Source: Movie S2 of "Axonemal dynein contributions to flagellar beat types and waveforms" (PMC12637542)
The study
The authors delete axonemal proteins one at a time in the single-flagellum parasite Leishmania mexicana (promastigotes) and test how each deletion affects swimming and flagellar beating. Parental cells can make a symmetric tip-to-base beat, used for swimming, or an asymmetric base-to-tip beat, used for turning.

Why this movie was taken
It compares live, freely swimming cells lacking one dynein heavy chain (HC; the motor subunit) with the parental strain. Cells had 10 min in 0.1% DMSO (solvent control) or 10 µM PDEi (compound B, a phosphodiesterase inhibitor). Phase contrast, no fluorescent marker, in a thin chamber. There are 22 labelled panels. Top block, left to right: parental, ΔODA-HCα, ΔODA-HCβ, ΔIDAf-HCα, ΔIDAf-HCβ (ODA, outer dynein arm; IDA, inner dynein arm). Bottom block: ΔIDAa, b, c, d, e and g-HC. In each block the upper row is DMSO and the lower row PDEi. The methods give a 20× objective and 100 frames per second for such videos; playback speed is not stated. Each panel has a scale bar; no clock.

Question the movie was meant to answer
How do cells lacking each dynein heavy chain move and beat their flagella, with and without PDEi?

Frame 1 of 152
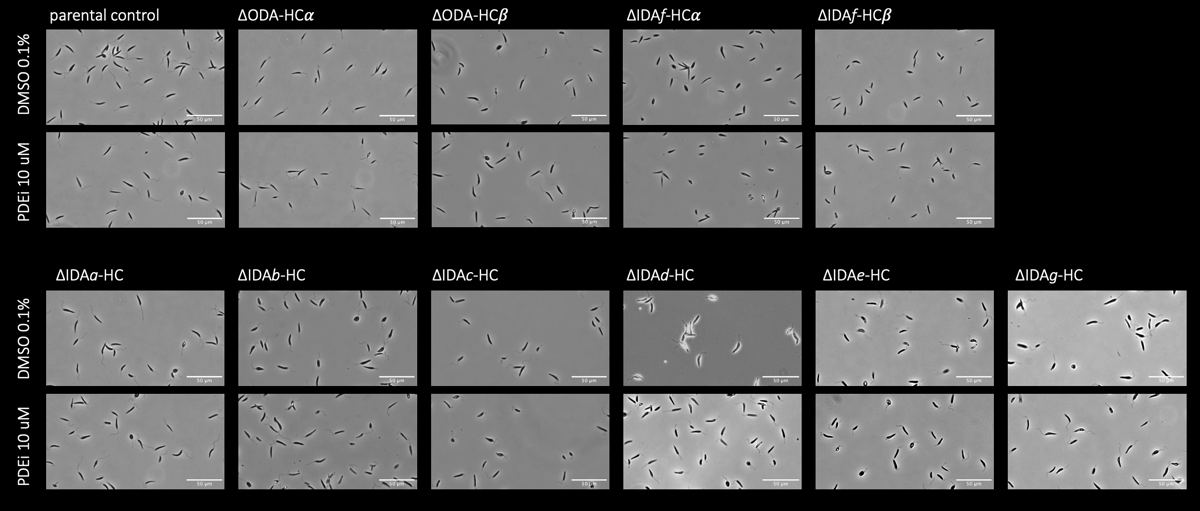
Leishmania promastigotes are slender cells driven by one flagellum that emerges from a pocket at the anterior end. Its axoneme is a ring of nine doublet microtubules around a central pair. Dyneins on each doublet hydrolyse ATP to slide the neighbouring doublet, and structural links turn sliding into bending. Outer arms are generally thought to supply much of the power and beat frequency, inner arms to shape the bend. The symmetric tip-to-base wave pulls the cell along flagellum first; the asymmetric base-to-tip beat reorients it. Removing one heavy chain at a time asks which motors each beat needs. PDEi should slow cAMP breakdown, so it probably tests whether cAMP signalling alters the beat, and whether that response needs a particular motor.

At this starting point every line contains mostly elongated promastigotes, so losing a heavy chain has not grossly disrupted body form. Thin flagella extend from many ΔIDAd and ΔIDAe cells in the close-up, showing that these mutants still assemble the organelle. A few ΔIDAe cells are rounded, and ΔIDAd cells in DMSO form a cluster, but parental cells also bunch together, so clustering alone is not a motility defect. The bright ΔIDAd bodies probably reflect phase optics. A single frame cannot yet reveal swimming or beat direction.

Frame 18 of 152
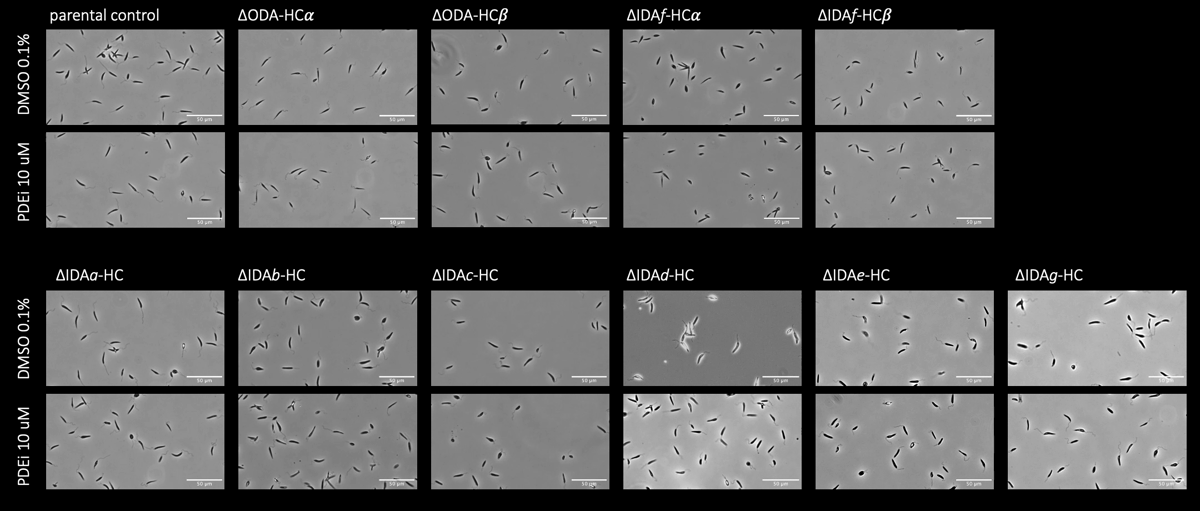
Parental, ΔIDAa and ΔIDAc cells in DMSO are swimming, so neither of these single-headed motors is needed for propulsion. The typical cell in each line covers about 7–10 µm, most of a body length, over these 17 frames, and two crossed ΔIDAc cells separate. Cells head in different directions, so bulk flow cannot explain it.

PDEi removes most of this travel. In parental, ΔIDAa and ΔIDAc cells the typical shift is only about 1–2.5 µm, yet flagella keep changing shape and bodies turn. The dyneins still work, but the beat no longer pulls the cell forward. In demembranated L. donovani, cAMP reverses the wave from tip-to-base to base-to-tip (PMC5110981), so a switch to the turning beat is the likely reason.

Both ODA lines and both ΔIDAf lines stay almost where they were, but differently. ODA-mutant flagella bend and some rock the body, while ΔIDAf flagella hardly move. Weak sliding force without a full outer arm, and failed bend formation without two-headed arm f, could explain this. The ΔIDAd cluster in DMSO holds together, but an isolated neighbour turns by about 27°, so that line is not wholly paralysed.

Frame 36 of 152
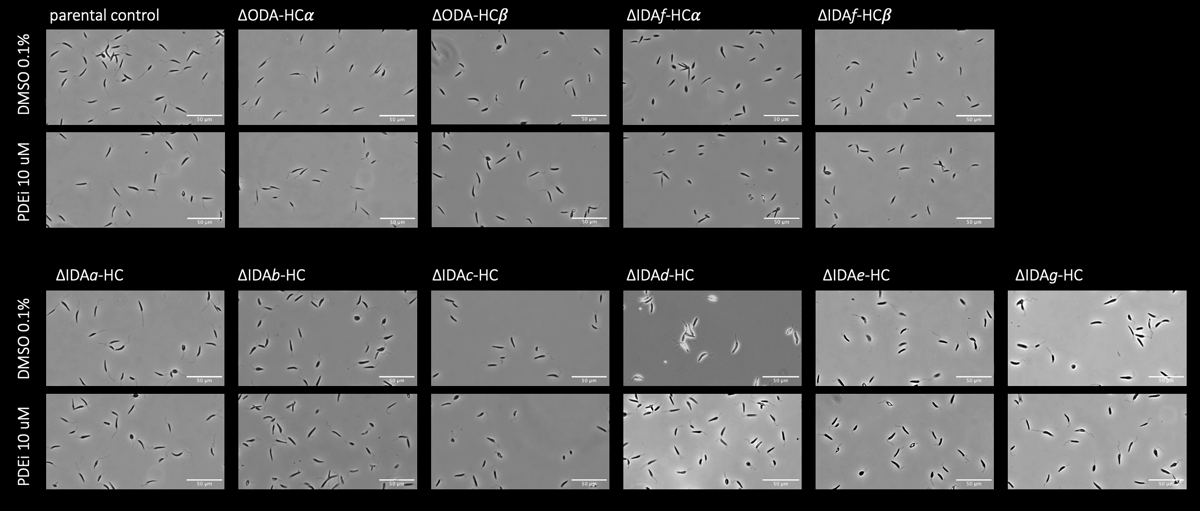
Fluid-drag-limited swimming continues in parental, ΔIDAa and ΔIDAc cells in DMSO: at this scale a cell stops almost at once when thrust stops, yet about 60–70% of tracked cells cover more than half a body length in this interval. One ΔIDAa cell swims about 15 µm along a curved path. Loss of IDAa or IDAc therefore leaves a beat that gives steady thrust.

In parental cells given PDEi, bodies instead turn by about 30° while typically shifting under 2 µm. One isolated cell shows the cycle: its flagellum straightens, bends again from near the body, and straightens again about a dozen frames later, while the body keeps turning the same way. That repeated, one-sided motion resembles the asymmetric beat used for turning. ΔIDAa cells in PDEi also bend their flagella with little travel, so cells lacking IDAa still respond.

One ΔIDAa cell in DMSO turns from a bright-centred ring into a dark body, probably by tilting through focus rather than changing shape. The ODA mutants beat without much travel, and the ΔIDAf mutants again barely move at all.

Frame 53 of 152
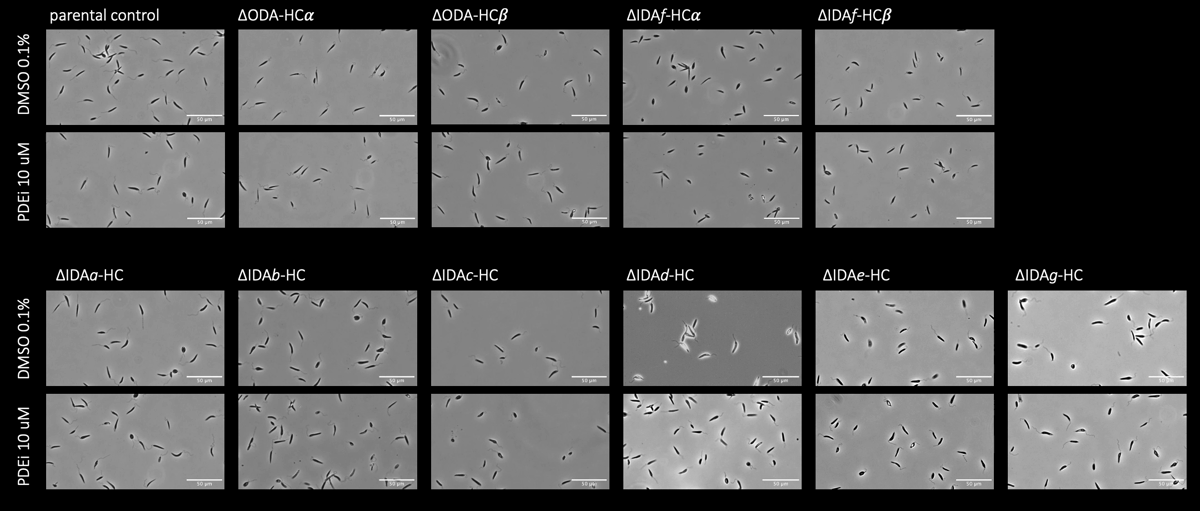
ΔIDAc cells continue to convert flagellar bending into travel. In DMSO the typical cell shifts by nearly 9 µm and the loose central group changes arrangement, with cells heading in several directions. Parental and ΔIDAa cells in DMSO keep swimming too.

ΔIDAe cells in DMSO are mixed. Two slender cells swim roughly 6 and 13 µm, and a rounded cell moves about 8 µm while turning, but most others gain little ground. The remaining dyneins can thus drive swimming without IDAe, though not in every cell here. In PDEi no tracked ΔIDAe cell travels: one bright-centred cell repeatedly changes outline and angle, probably rolling or tilting as its flagellum beats, and neighbours pivot. This matches the loss of travel in parental cells under the inhibitor.

An isolated ΔIDAd cell in DMSO rotates by about 30° with a hooked flagellum leading, while another with an upright flagellum barely turns. Its axoneme is therefore slow and ineffective rather than dead, and the turning cell is not firmly stuck to the glass. The ODA and ΔIDAf mutants remain largely in place, with no PDEi rescue.

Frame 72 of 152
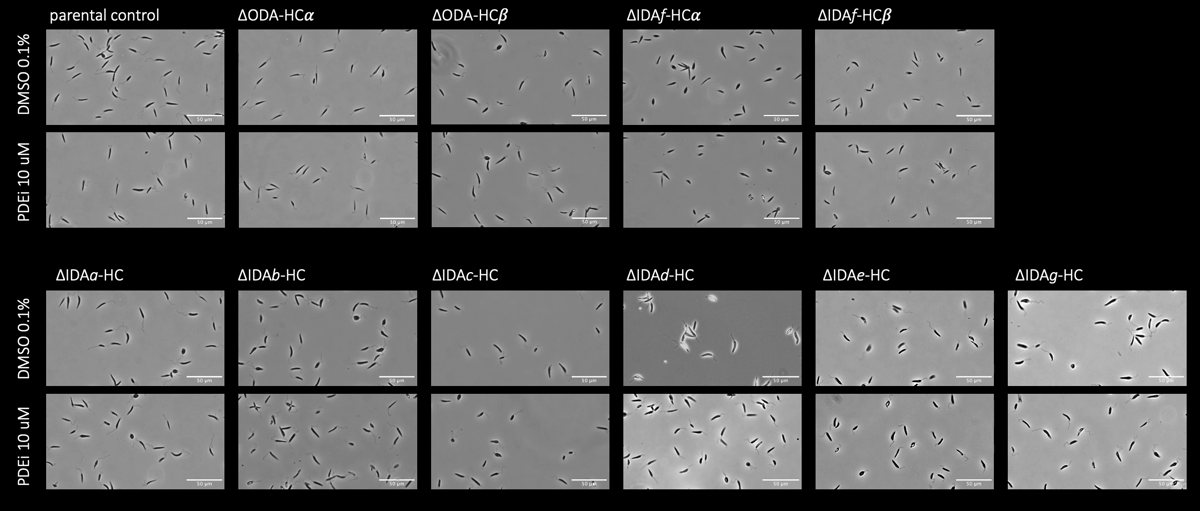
The contrast between swimming and non-swimming lines persists, which fits a lasting property of each axoneme, or of its response to PDEi, better than a pause between beats. In DMSO, parental, ΔIDAa and ΔIDAc cells keep travelling, typically by about 7–9 µm, and the parental bunch loosens as cells leave it. ΔIDAb cells in DMSO mostly make small shifts, with a few swimming.

PDEi has not shut off dynein activity: parental and ΔIDAb cells change angle, ΔIDAb cells by about 45° typically, while moving only about 2–3 µm. The motors are working on rotation rather than progress, as expected of an asymmetric beat.

In DMSO two slender ΔIDAe cells each travel about 10 µm and a rounded one moves about 7 µm along an arc, while many neighbours stay put. A ΔIDAg cell in DMSO also swims about 9 µm, so IDAg is not strictly required either.

ΔIDAd cells change little; the isolated turning cell in DMSO advances its rotation only slightly, which suggests weak, slow bending. The ODA and ΔIDAf mutants remain nearly fixed in both treatments.

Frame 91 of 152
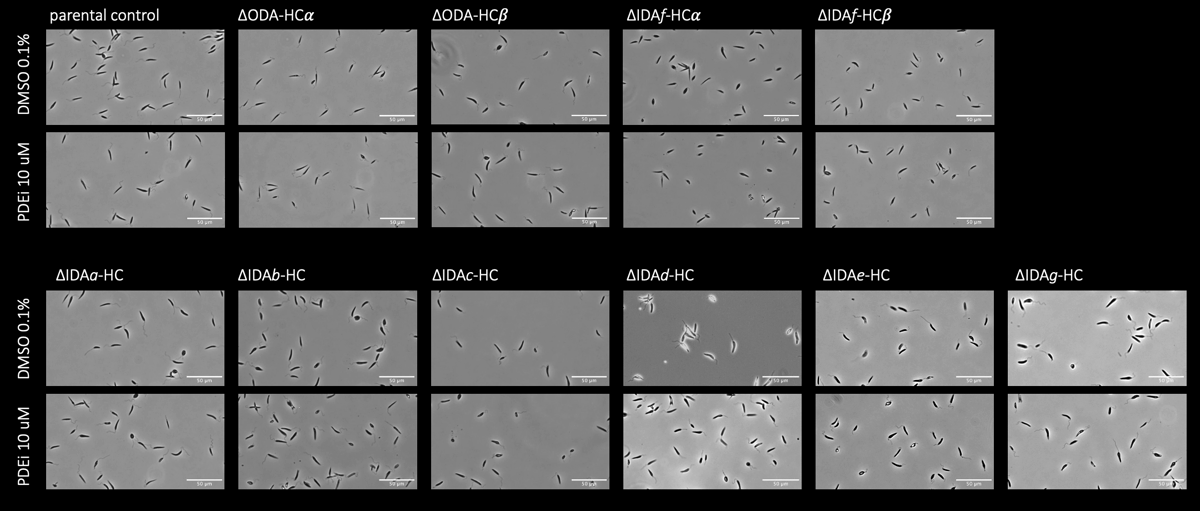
Several ΔIDAe cells in DMSO make directed progress, so the remaining dyneins can turn bending into propulsion without IDAe. Two cells lying side by side slide past each other until they lie nearly end to end, their flagella stretched out in opposite directions; the faster covers about 9 µm. A third cell nearby swims about 10 µm behind a long, extended flagellum, and a rounded cell travels about as far. Flagellum-first travel would fit the tip-to-base beat. Most other ΔIDAe cells gain little ground, so the line is mixed, and in PDEi none travels.

Parental, ΔIDAa and many ΔIDAc cells in DMSO keep swimming. In PDEi their counterparts mostly turn or flex in place, so the inhibitor lowers travel whichever of these motors is missing.

The ODA mutants beat with little net movement and the ΔIDAf mutants stay almost still in both treatments. The isolated ΔIDAd cell in DMSO turns by a further 30° or so while advancing only about 4 µm, so its axoneme still bends but gives little thrust. PDEi does not restore travel in any of these lines.

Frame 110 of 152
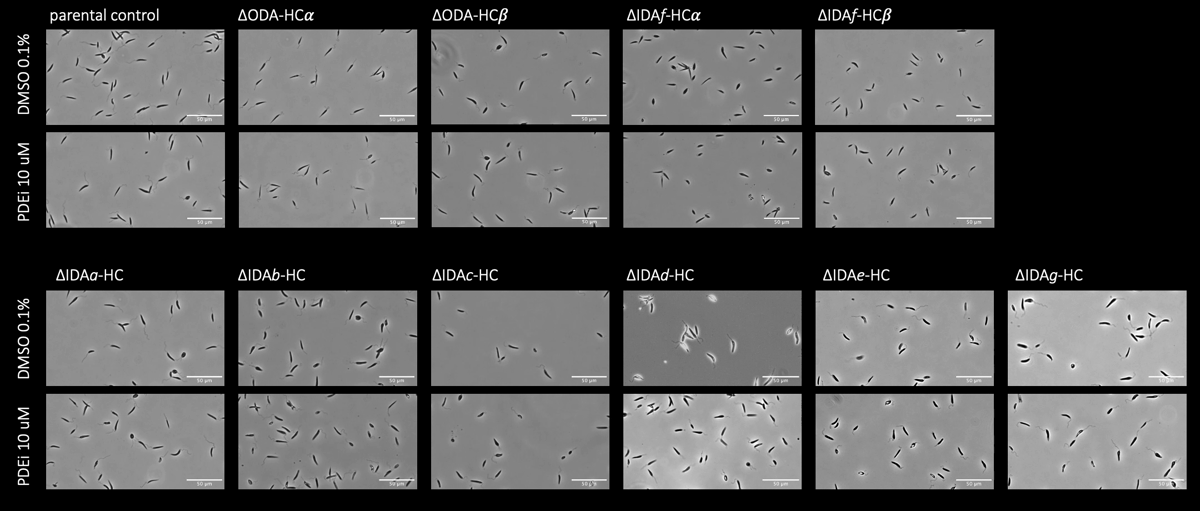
The two ΔIDAe cells in DMSO that slid past each other keep swimming apart, so that advance was neither a single slip nor release from contact. Each has its flagellum extended ahead, one covering about 12 µm and the other about 5 µm, and a clear gap opens between them. The third swimmer also continues flagellum first for about 12 µm. Sustained flagellum-first travel fits the tip-to-base beat. Other inner arms and the outer arms can therefore probably drive that beat without IDAe.

A rounded ΔIDAe cell travels about 9 µm while swinging through about 40°, so it follows an arc rather than turning on one spot. Many other cells in that field stay put, and the PDEi cells tilt or pivot in place. One genotype thus gives both swimming and stationary cells, so beat mode, body shape or tethering probably matters alongside the missing motor.

Parental, ΔIDAa and ΔIDAc cells in DMSO continue to travel, while parental cells in PDEi mostly turn, with only a few shifting half a body length. The ODA and ΔIDAf mutants gain little ground. The isolated ΔIDAd cell turns by another 20°, still without useful propulsion.

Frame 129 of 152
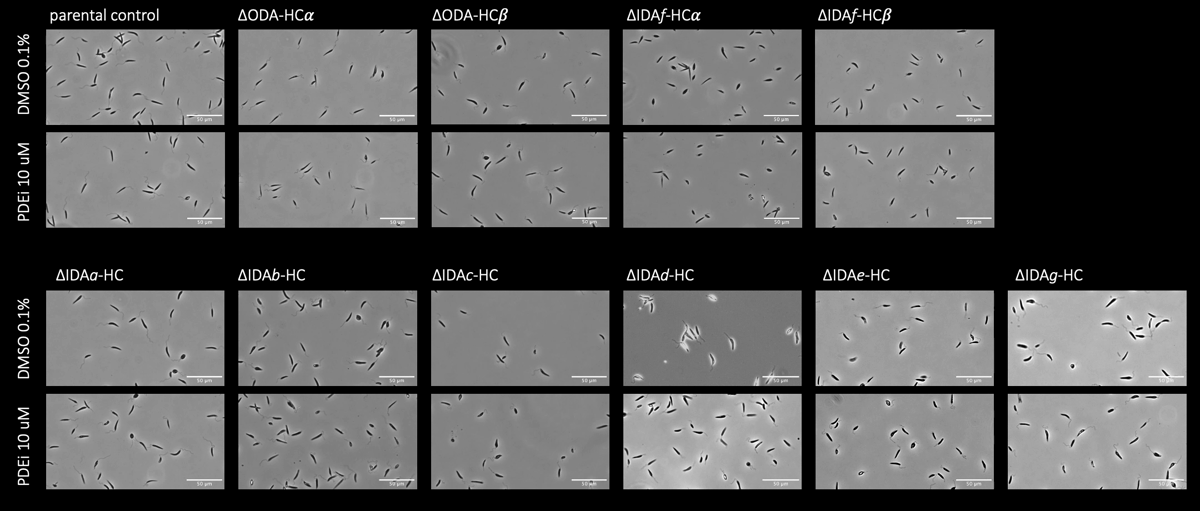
A ΔIDAe cell in PDEi rocks or rolls on the spot: its bright-centred outline narrows to a dark body, then opens again while the cell stays put. That reversal favours the body turning about its long axis or tilting through focus over lasting rounding. Flagella in this field keep beating, so the force probably goes into rotation, though tethering could do the same. In DMSO two slender ΔIDAe cells swim about 8–11 µm and the rounded one about 10 µm, so this line contains persistent swimmers that are absent from the PDEi field.

Parental and ΔIDAa cells in DMSO travel by about 7–9 µm, and ΔIDAc neighbours come to lie close together at new angles. Parental cells in PDEi turn and shift slightly, so their axonemes work without giving much propulsion.

ΔIDAg cells mostly hold position in both treatments, but their flagella beat and a few DMSO cells swim, one covering about 7 µm. They are thus unlike the ΔIDAf lines, whose flagella are nearly still, and the ODA lines, which rock weakly. ΔIDAd cells bend slowly, and one turns by about 26°. PDEi brings no rescue to any of them.

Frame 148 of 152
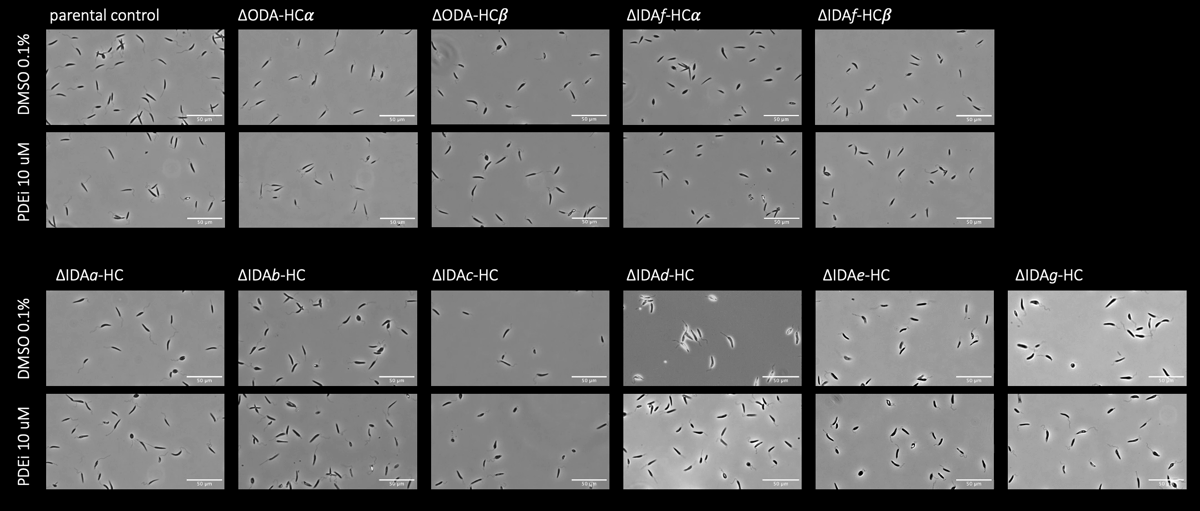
Parental, ΔIDAa and ΔIDAc cells in DMSO keep swimming late in the movie, each typically covering about 7–8 µm in this interval. Their travel is sustained, so IDAa and IDAc are each dispensable for propulsion. The central ΔIDAc group rearranges again as one cell moves away from a crossed pair.

Parental cells in PDEi remain active but no longer travel like this. Neighbouring cells swing across each other into a crossed group, and bodies typically turn by about 20° while shifting less than 2 µm. The inhibitor leaves dynein sliding intact and changes what it achieves, most simply by favouring the asymmetric turning beat.

ΔIDAe cells in PDEi still open and narrow their bright-centred outlines on the spot. In DMSO three cells again travel about 7–9 µm.

Most ΔIDAg cells hold their places, though single DMSO cells swim. ODA mutants beat with little gain, the isolated ΔIDAd cells turn slowly, and ΔIDAf cells are almost motionless. PDEi does not restore travel in these lines, but an inhibitor that takes away travel from motile cells would not be expected to.

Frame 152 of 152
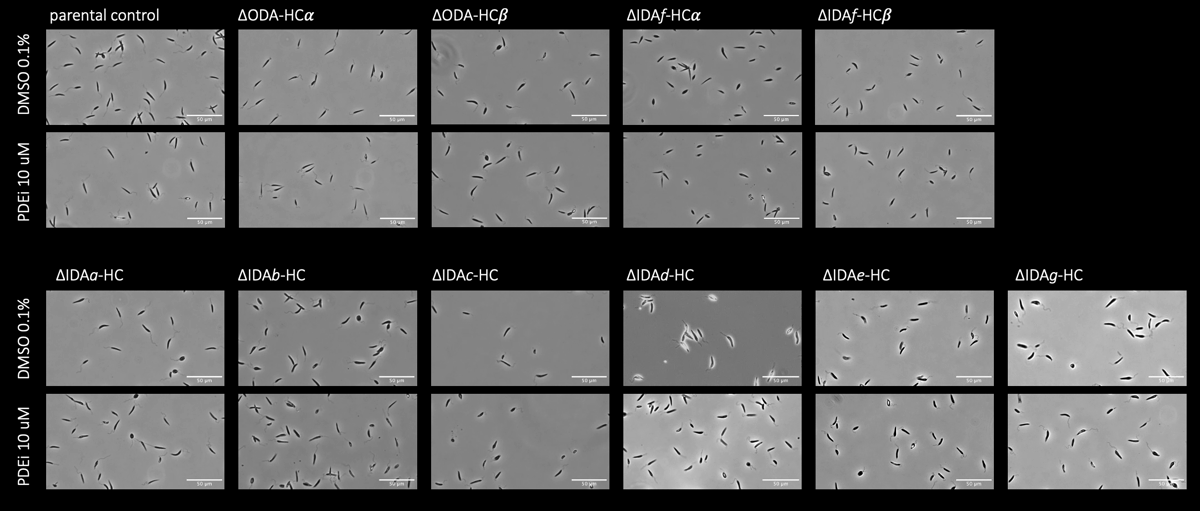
Over these last four frames the arrangement barely changes, but the ranking of the lines still holds. Parental, ΔIDAa and ΔIDAc cells in DMSO advance by roughly 1–2 µm, as expected of steady swimmers over so short an interval. Parental cells in PDEi shift less than half as far as those in DMSO and mainly adjust their angles within and around the crossed group.

In PDEi, one bright-centred ΔIDAe cell alters its outline slightly without travelling, consistent with rolling or tilting. The isolated ΔIDAd cells scarcely move, too briefly to judge their slow turning. ΔIDAf cells are the stillest of all, and ODA-mutant cells shift only slightly.

The lack of PDEi rescue should not be read as failed cAMP signalling: the inhibitor's main effect here is to replace travel with turning or flexing in cells that could swim.

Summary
Each promastigote is driven by one flagellum, in which dyneins slide doublet microtubules and structural links turn sliding into bending. All lines have mostly slender cells. In DMSO, parental, ΔIDAa and ΔIDAc cells swim throughout, typically covering about 6–8 µm every 18 frames. Some ΔIDAe cells swim too: two slide past each other and move apart (frames 72–110), a third travels more than 70 µm, and a rounded one follows an arc. ΔIDAb cells are intermediate, and a few ΔIDAg cells swim. An isolated ΔIDAd cell slowly turns through half a circle (1–148). ODA mutants rock or bend in place, and ΔIDAf cells are almost motionless. In PDEi, parental cells mostly turn on the spot.

The frame interval is uncertain. At 100 frames per second parental cells would swim at about 40 µm/s, against a published mean of 18 µm/s for procyclic L. mexicana (PMC8238501). Frames were probably dropped, so the movie may span several seconds rather than 1.5 s.

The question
Largely answered for movement, partly for beating. IDAa and IDAc are individually dispensable for swimming; IDAb, IDAe and IDAg are not strictly required, since some mutant cells swim. Without ODA-HCα or ODA-HCβ, flagella beat with little travel, and much of the small shift of ΔODA-HCα cells in DMSO is shared by the whole field, as in drift. Loss of either IDAf chain leaves flagella nearly still in both treatments, about 5% of parental flagellar activity or less. ΔIDAd flagella bend slowly and weakly.

PDEi cuts travel sharply in parental cells (7.8 to 2.1 µm per 18 frames), ΔIDAa (6.2 to 0.8) and ΔIDAc (7.7 to 0.9), and abolishes long runs in ΔIDAe, while flagella keep beating. One parental flagellum repeats a slow, one-sided cycle about every 12 frames as its body turns. This fits a switch towards the asymmetric turning beat, as cAMP causes in demembranated L. donovani (PMC5110981), and that response does not need IDAa or IDAc. PDEi rescues no mutant. Fast-beat direction and frequency stay unresolved, and each condition is a single field.

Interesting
Outer-arm and arm-f mutants fail differently: the first still bend, the second hardly do. Losing the distal outer-arm docking complex in L. mexicana reduces tip-to-base and increases base-to-tip beating (PMC11971395), so ODA mutants here may keep mainly the turning beat. Arm f may be needed to start any bend. I am confident of the contrast, unsure of the cause. High-speed tracing of each waveform, with tomography of the arms and add-back of each gene, would test it.

In parental swimmers, bends appear to run base to tip, about a fifth to a quarter of a cycle per frame, although the cells move flagellum first. This is probably a strobe effect: a fast tip-to-base wave looks reversed when frames are dropped. Confidence is moderate. The original recordings would settle it.

ΔIDAd cells cluster in DMSO but are spread out in PDEi. Clustering could follow from weak motility or incomplete daughter separation, but these are single fields with different phase contrast. Confidence is low. Replicate counts with DNA and flagellum staining would help.

